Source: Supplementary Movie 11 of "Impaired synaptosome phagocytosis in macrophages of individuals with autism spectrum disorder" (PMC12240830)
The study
The authors grow macrophages from blood monocytes of adults with autism spectrum disorder or typical development (TD), using GM-CSF or M-CSF. They add synaptosomes purified from human iPSC-derived neurons, film the cells, and test whether uptake differs between groups and whether the surface receptor CD209 matters for it.

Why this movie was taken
It belongs to the CD209 knockdown experiment. The cells are M-CSF macrophages from one TD donor (TD10), transfected on culture day 3 with non-targeting siRNA, a control for CD209 siRNA, and collected on day 6 for the assay. The synaptosomes carry pHrodo Red, which brightens in acidic compartments, but this single panel is the phase-contrast channel (label "Ph"), so the dye is not visible here; the Texas Red channel is a separate movie. 20x objective; 11 frames, one every 9 min for 90 min, starting immediately after synaptosomes were added. Scale bar 10 µm.

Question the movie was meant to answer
How do control-transfected macrophages look and behave during 90 min with synaptosomes, for comparison with CD209-siRNA and sham-treated cells?

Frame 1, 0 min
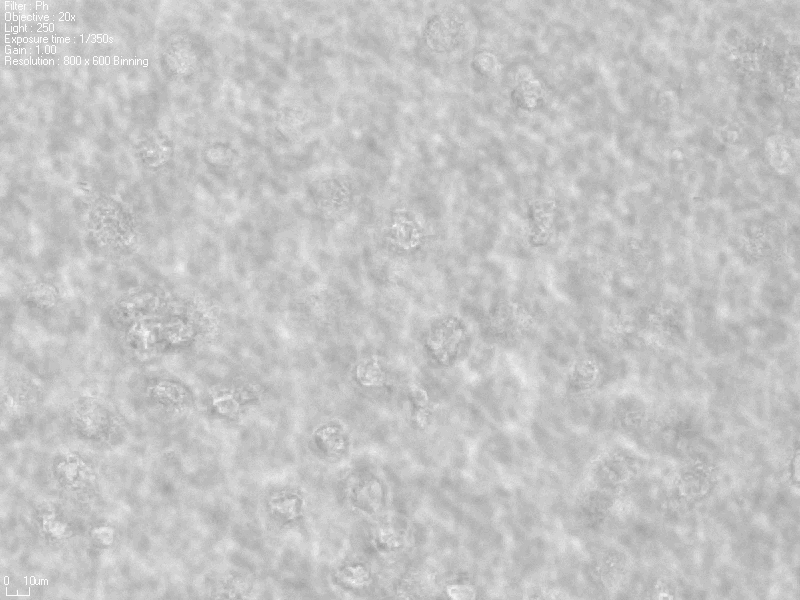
These are human macrophages grown from one typically developing donor's blood monocytes with M-CSF, which generally favours a strongly phagocytic state. They have just been given synaptosomes, pinched-off nerve terminals from iPSC-derived neurons. In phagocytosis generally, surface receptors bind such a target, actin pushes membrane around it, and the resulting phagosome acidifies as it fuses with endosomes and lysosomes; that acidification is what pHrodo reports in the companion channel. CD209 (DC-SIGN), a lectin that binds mannose- and fucose-bearing glycans, is the receptor under test. Non-targeting siRNA should leave it in place, so these cells show how transfected macrophages behave with the receptor intact.

At time zero the cells are scattered, mostly single, with one cluster of several in contact. Most are compact, rounded to oval and roughly 15–20 µm across, with coarse granular interiors probably made of vesicles and folded membrane. A few look flatter and fainter, and few show clear protrusions, so most are not visibly polarised; recent collection for the assay may contribute. Synaptosomes, typically about a micrometre or less, cannot be told apart from the mottled background, which may include suspended material or be optical. Binding and uptake therefore cannot be judged yet; spreading, ruffling and movement can be followed from here.

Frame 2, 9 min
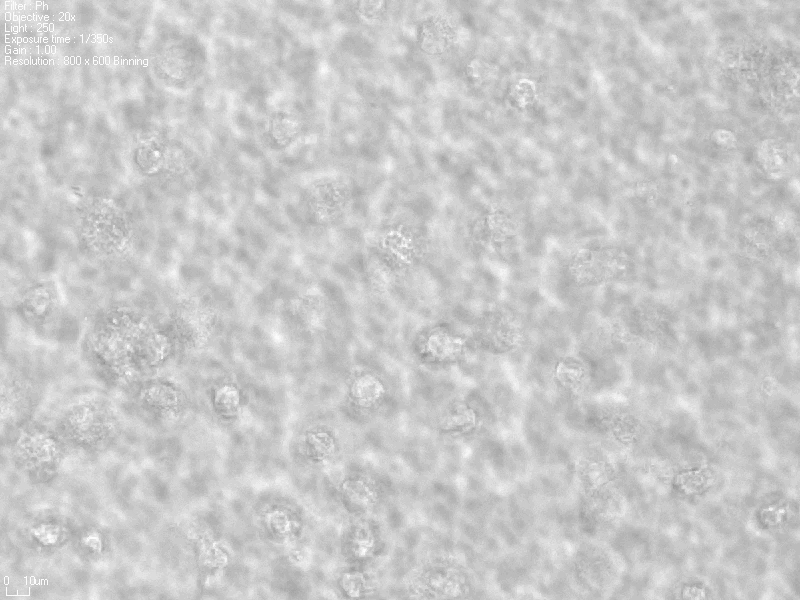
The macrophages are shifting and reshaping within the first 9 minutes, but they are not yet spreading as a population. Many remain close to their starting places. Near the middle of the field, an oval cell has become broader and more irregular, its granular interior standing out more, and a neighbour now looks rounder and fuller. In the upper left, two cells that lay about 30 µm apart now apparently touch, their centres about 11 µm apart; if they are the same two, contacts are already forming. The cluster has a rounder outline and its members no longer resolve separately, but its footprint is still about 35 µm across, so tightening is not shown. The shape changes probably reflect actomyosin remodelling of the cortex.

The whole field shifted by about 4 µm, too little to explain the larger moves. Some cells may be crawling, while weakly attached ones could be settling or carried by medium just after the addition. An elongated cell seen at the start cannot be matched with certainty across the 9-minute gap. Sharper granules could partly reflect focus. No phagocytic cup or particle entry is resolved, so these changes cannot be attributed to synaptosome binding.

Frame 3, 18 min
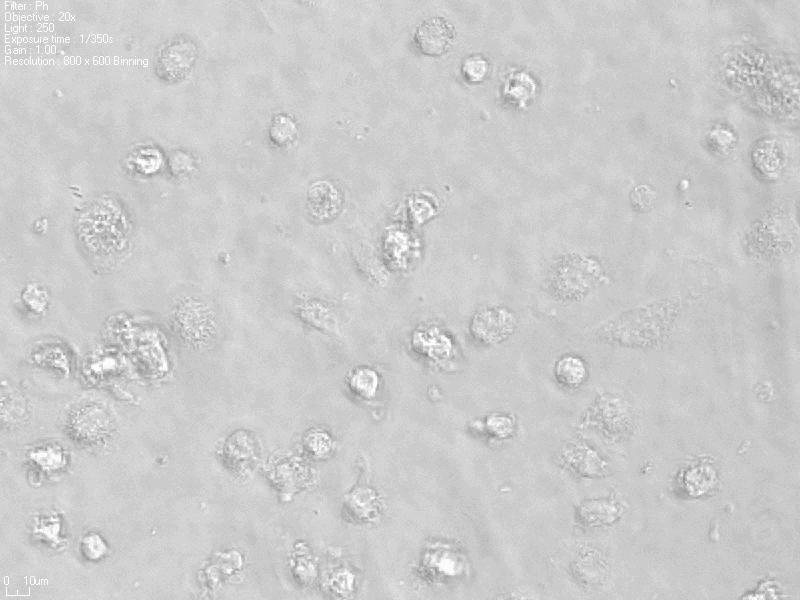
The macrophages are adherent and individually active, in a mix of states: compact, bright, rounded cells sit beside flatter granular ones with irregular fringes, a broad tapering cell and one with a thin tail. This mix suggests that cells differ in how far actin-driven spreading and adhesion have progressed. The mottled haze has cleared, probably mainly an optical change, so much of the new detail was hidden before and cannot be counted as fresh spreading.

Movement is uneven. Many cells keep their places, and the upper-left pair stays in contact, while a pair below the cluster now lies where no cells were clear at 9 min, and a second cell touches the granular one near the middle; crawling or late settling could explain both. The cluster now resolves into distinct cells with a bright, folded edge. Small particles lie between cells, but they cannot be identified as synaptosomes, and no engulfment is resolved.

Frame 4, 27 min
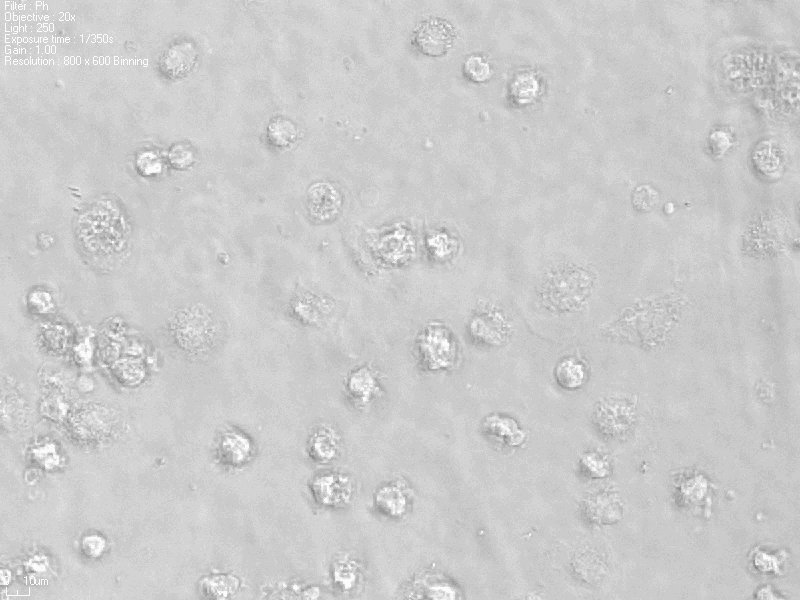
The macrophages are now clearly motile, and several pull in their margins rather than spreading further. In the upper middle of the field, one cell of a touching pair has apparently moved from above its partner to beside it, roughly 15–20 µm in 9 minutes, plausible for crawling. Below the middle, a loose trio has separated: the fringed cell on its left is now compact and bright, while its central cell has apparently shifted away. A nearby cell has lost its thin tail and rounded up, and a fringed cell at lower right has drawn into a compact, bright body. Such changes probably reflect adhesion release and actomyosin contraction. The 18-minute shape mix therefore should not be read as stages of one-way spreading.

The cluster has gained contacts, with the crescent-shaped cell beside it apparently joining, while several broad, flat cells barely move, which argues against bulk drift. One bright cell near the centre looks larger, but no particle is seen entering it, so spreading, contact with another cell and uptake remain indistinguishable.

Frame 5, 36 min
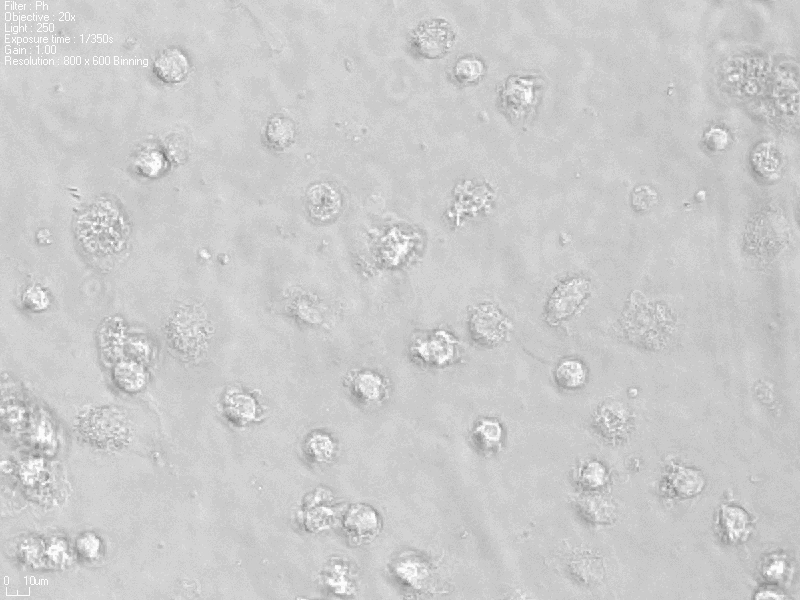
The macrophages keep making and breaking contacts, so only the core of the clustering noted at 27 min has held. The cluster has split: three cells remain tightly packed, while its left-hand members are gone and a larger group now lies at the nearby field edge. They may have crawled there, but 9-minute gaps prevent certain tracking. A thin strand near the remaining trio could be a retraction fibre.

Near the middle, the touching pair has come apart. Its smaller member apparently moved about 20–25 µm and now has an irregular, ruffled outline, consistent with active protrusion. Farther right, one flat cell has contracted to a narrow oval and the tapering cell has lost its extension, whereas other broad cells hardly move. Adhesion turnover and actomyosin contraction probably underlie this local reshaping. No particle is seen entering a cell, so ruffling alone cannot establish synaptosome uptake.

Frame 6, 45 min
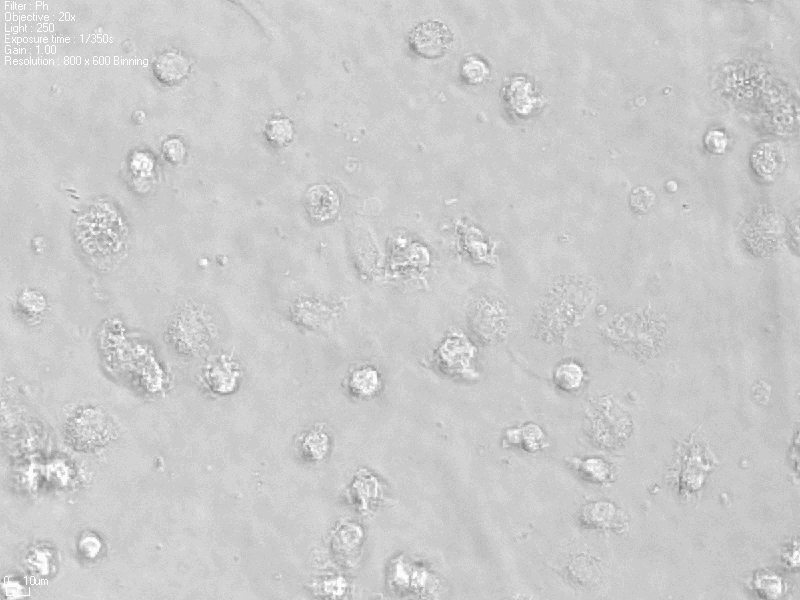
The macrophages are cycling between contraction and spreading. Right of the middle, the cell that had narrowed to an oval by 36 min is broad, thin and fringed again, so that contraction was reversible. Farther right and lower, a compact cell now appears flattened with radiating spikes, probably actin-rich protrusions or retraction fibres. Such switching suggests that the balance between actin-driven protrusion and myosin contraction is shifting cell by cell.

The packed trio has stretched into one elongated mass whose borders no longer resolve; this probably reflects cells sliding over one another, and fusion cannot be inferred. Its thin strand has gone, which fits a short-lived retraction fibre. A fringed neighbour has apparently crawled about 15–20 µm toward the trio, while in the upper left a touching pair has separated and its flatter member has rounded up.

Several broad cells still hold their places. No particle can be followed into a cell, so uptake remains unresolved at mid-assay.

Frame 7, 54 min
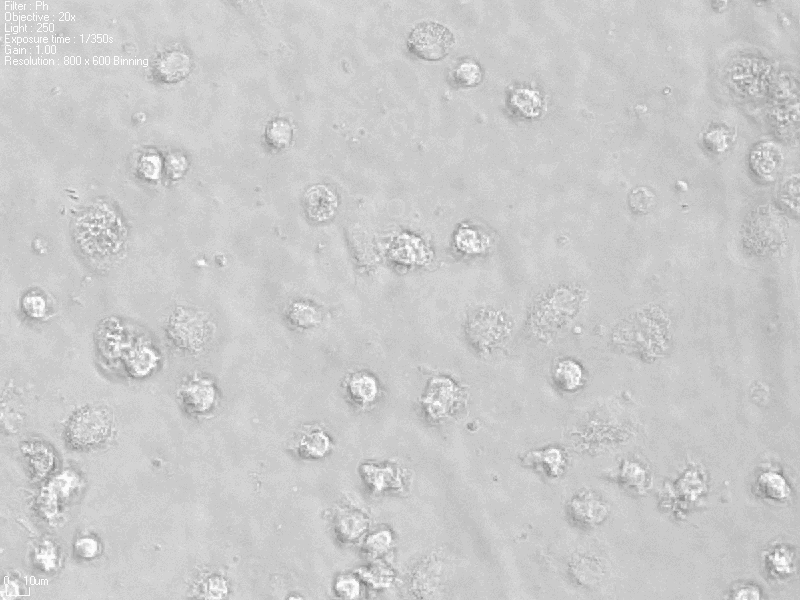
Contraction outweighs spreading among the more active macrophages over this interval, and contacts keep turning over. The ruffled cell near the middle has become compact, a broad cell to its lower left has drawn in its margin, and the spiky cell at lower right has lost most of its radiating processes. Myosin-driven cortical tension and adhesion release probably pull these margins in, but several broad, granular cells barely change, so the response is not population-wide.

The elongated mass has shortened, and a rounded cell edge is visible within it again, which supports sliding of separate cells over fusion. Its fringed neighbour has rounded and now lies about 15 µm away from its earlier position. The separated upper-left pair is touching again, and a loose group has gathered at the lower edge, while a bright cell just below the middle has apparently crawled about 20 µm from its flat neighbour. No particle entry is resolved, so this remodelling cannot be tied to synaptosome uptake.

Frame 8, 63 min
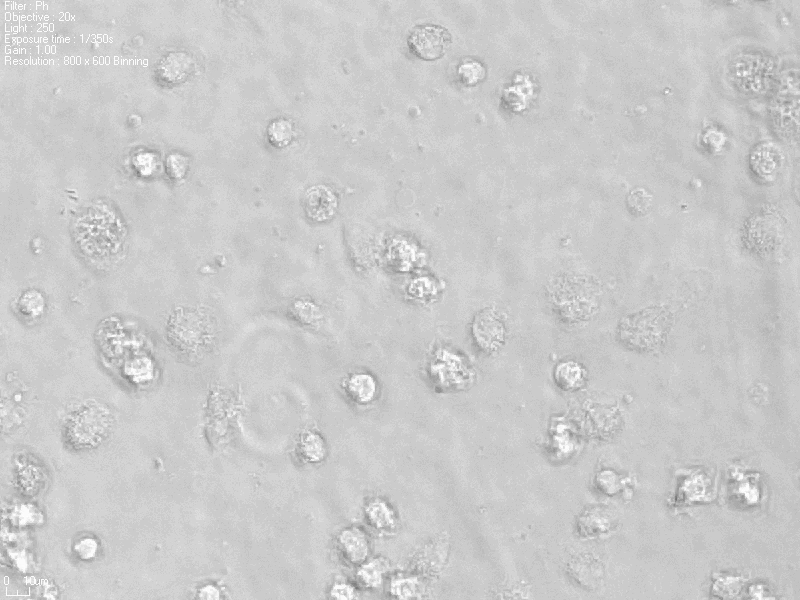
The macrophages are still swapping between contracted and spread states, so the net contraction at 54 min was temporary. Left of the middle, a compact cell has apparently flattened into a broad, fringed one, while a broad cell right of the middle has drawn in to a narrow oval. Crawling continues: a bright cell has apparently moved about 25–30 µm to touch the granular cell near the middle, and the formerly tailed cell at lower right is now ruffled against a flat neighbour. Actin protrusion and myosin contraction probably still alternate cell by cell.

One ruffled cell just below the middle has shifted roughly 13 µm, away from a dark particle that lay beside it. The particle is gone from its place, and a similar dark spot now sits on the cell's margin. If it is the same particle, it travelled about 20 µm after the cell, which would fit a tether or surface capture, but it could also be a different particle. It is a few micrometres wide, large for a single synaptosome, and internalisation is not shown. Several broad cells remain nearly stationary.

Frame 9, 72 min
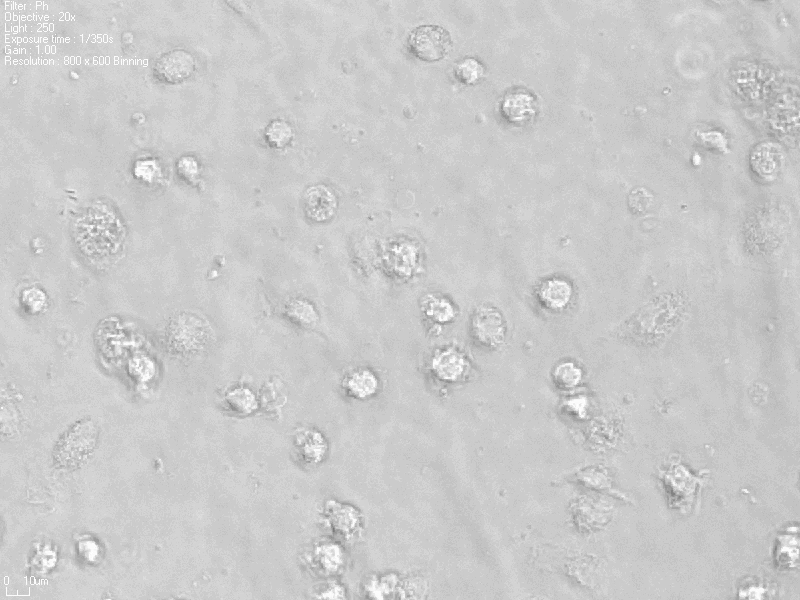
The macrophages keep switching shape and partners, with no sign of settling late in the assay. Right of the middle, a broad, flat cell has apparently contracted into a compact, bright sphere, and the fringed cell left of the middle has been replaced by a smaller body beside a ragged membrane fringe. Conversely, a rounded cell at lower right has flattened into a spindle, and its spiky neighbour again bears stiff processes. Local contraction and protrusion probably still alternate. Contacts turn over too: the bright cell has left the granular one, the upper-left pair has parted, and the lower-left group has largely dispersed or left view.

The ruffled cell below the middle has rounded, and a small particle now lies just outside its body. If this is the 63-minute particle, it was not engulfed, which weakens the capture reading, although a thin membrane tether could be unresolved. Several broad granular cells remain in place.

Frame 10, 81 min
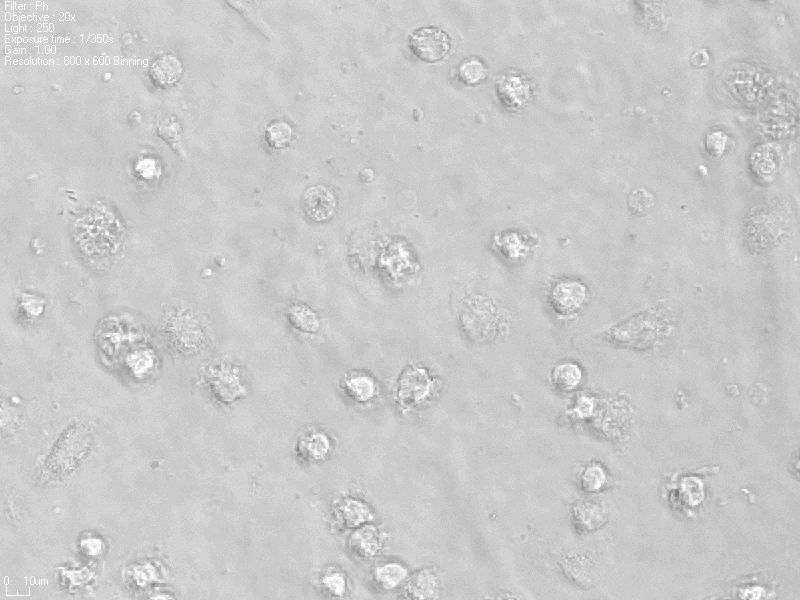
The macrophages are still motile and reversible in shape at 81 min. Near the middle, a loose trio has broken up: one cell has apparently flattened into a thin, broad form, and the cell beside the ambiguous particle has apparently crawled about 17 µm toward a neighbour and ruffled again. The third is no longer where it was; a ruffled cell now farther up and right could be it, but that would need an unusually fast move of about 40 µm.

The spindle at lower right has rounded up, reversing its 72-minute flattening, while the broad cell to the right has drawn out a long taper. In the upper left, a compact cell has apparently moved roughly 18 µm and become elongated with a tail, which suggests polarised crawling. Shifting protrusion, contraction and adhesion release probably still drive this.

The particle is no longer identifiable at its earlier place, so its fate, including capture, stays unresolved. Several broad granular cells remain in place.

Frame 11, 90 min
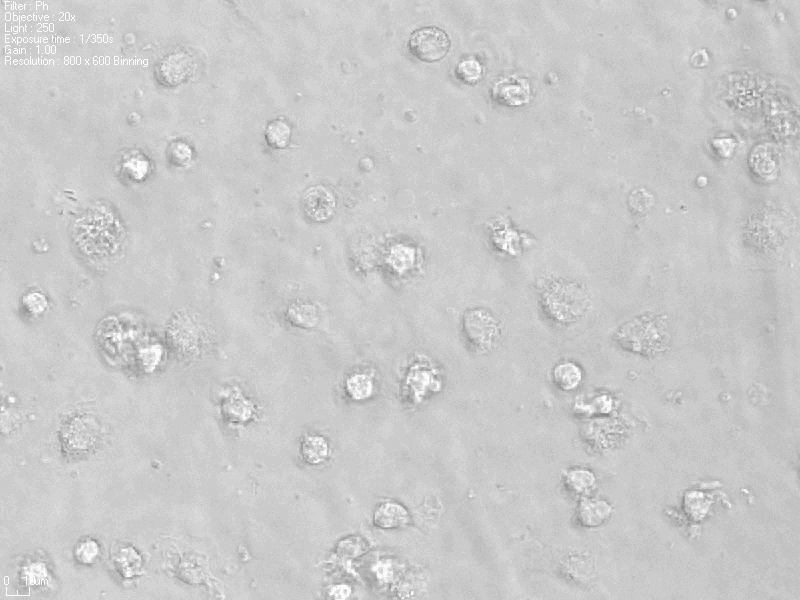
The macrophages end the 90 minutes as they spent it, motile and reversible in shape. Right of the middle, two neighbours swap states: the compact cell has apparently flattened into a broad, granular form, while the thin, spread cell has contracted to a compact oval. The tapering cell farther right has withdrawn its process, and the elongated cell at lower left is now rounder and fringed. Opposite changes so close together favour cell-by-cell control of actin protrusion and myosin contraction over a shared cue.

In the upper left, a rounded cell now lies about 10 µm away, where the tailed cell's tip was. If it is the same cell, the 81-minute "tail" was more likely a leading or anchoring extension than a trailing one.

Near the lower edge, cells have regrouped, and one lies beside a thin, ragged fringe. Several broad granular cells remain in place. No particle entry is resolved, so these control cells show active remodelling, but uptake needs the pHrodo channel.

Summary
Macrophages sample their surroundings by pushing out actin-driven membrane, pulling it back with myosin and renewing their adhesions. The same machinery can capture synaptosomes, but here it shows only as shape change and movement. At 0 min the cells looked mostly rounded through a haze that largely cleared by 18 min, probably an optical change, so early spreading cannot be judged. By 27 min, compact bright cells, fringed cells and broad granular cells coexisted, and some had apparently crawled 15–20 µm in 9 minutes. From 36 to 90 min, many contacts formed and broke, although the core of the left-hand cluster stayed in contact from 18 min to the end. Individual cells alternated between spread and contracted states. Right of the middle, one cell was broad at 27 min, a narrow oval at 36, broad at 45, a bright sphere at 72 and broad again at 90. Meanwhile, several broad granular cells barely moved. The population therefore kept remodelling without a shared trend; actomyosin as the cause is inferred.

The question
The movie answers this for shape and behaviour. Control-transfected macrophages are varied in shape. Many remain attached and active for 90 minutes: they ruffle, crawl, change partners and reverse their spreading, best seen at 27, 45, 72 and 90 min. Others stay broad and nearly stationary. No general rounding, detachment or growing aggregation develops, although viability was not measured. The 0 and 9 min frames are too hazy for a firm baseline. Particle entry is not resolved in phase contrast; the one candidate capture (63–81 min) stayed ambiguous. The companion pHrodo movie of the same field shows that uptake does proceed: the number of clearly labelled cell-sized objects rises from 14 at 18 min to more than 30 from 54 min. For comparison, the sham field is about as mobile, with roughly 35–50% of cell-like features displaced by more than 5 µm per interval in both, while the CD209-siRNA field is quieter (13–20%). pHrodo still rises in all three. With one field each, and different cell densities, neither difference nor likeness can be assigned to CD209.

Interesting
Broad granular cells hold their places while neighbours crawl, for example at upper left from 0 to 90 min. In the companion movie that cell gains almost no pHrodo signal, and several similar cells stay dim. They could be firmly adherent, differently differentiated or dying. Breadth alone is not the explanation, because the cell right of the middle that cycles through shapes becomes one of the brightest. I am confident of the contrast, not its cause; a viability dye and adhesion and polarisation markers would test it.

Neighbouring cells change shape oppositely, as between 81 and 90 min. This suggests cell-autonomous cycles, though contact or local particles could trigger them. Reversibility is fairly sure, autonomy uncertain. Imaging every 10–20 seconds with an actin reporter, with and without synaptosomes and with ROCK or Arp2/3 inhibitors, would help.

Ragged membrane fringes lie beside compact cells at 72 and 90 min. They could be unretracted lamellae, membrane left behind by migration, or remains of damaged cells. Confidence is low because tracking is coarse. A membrane dye, annexin V and a dead-cell stain could separate these.

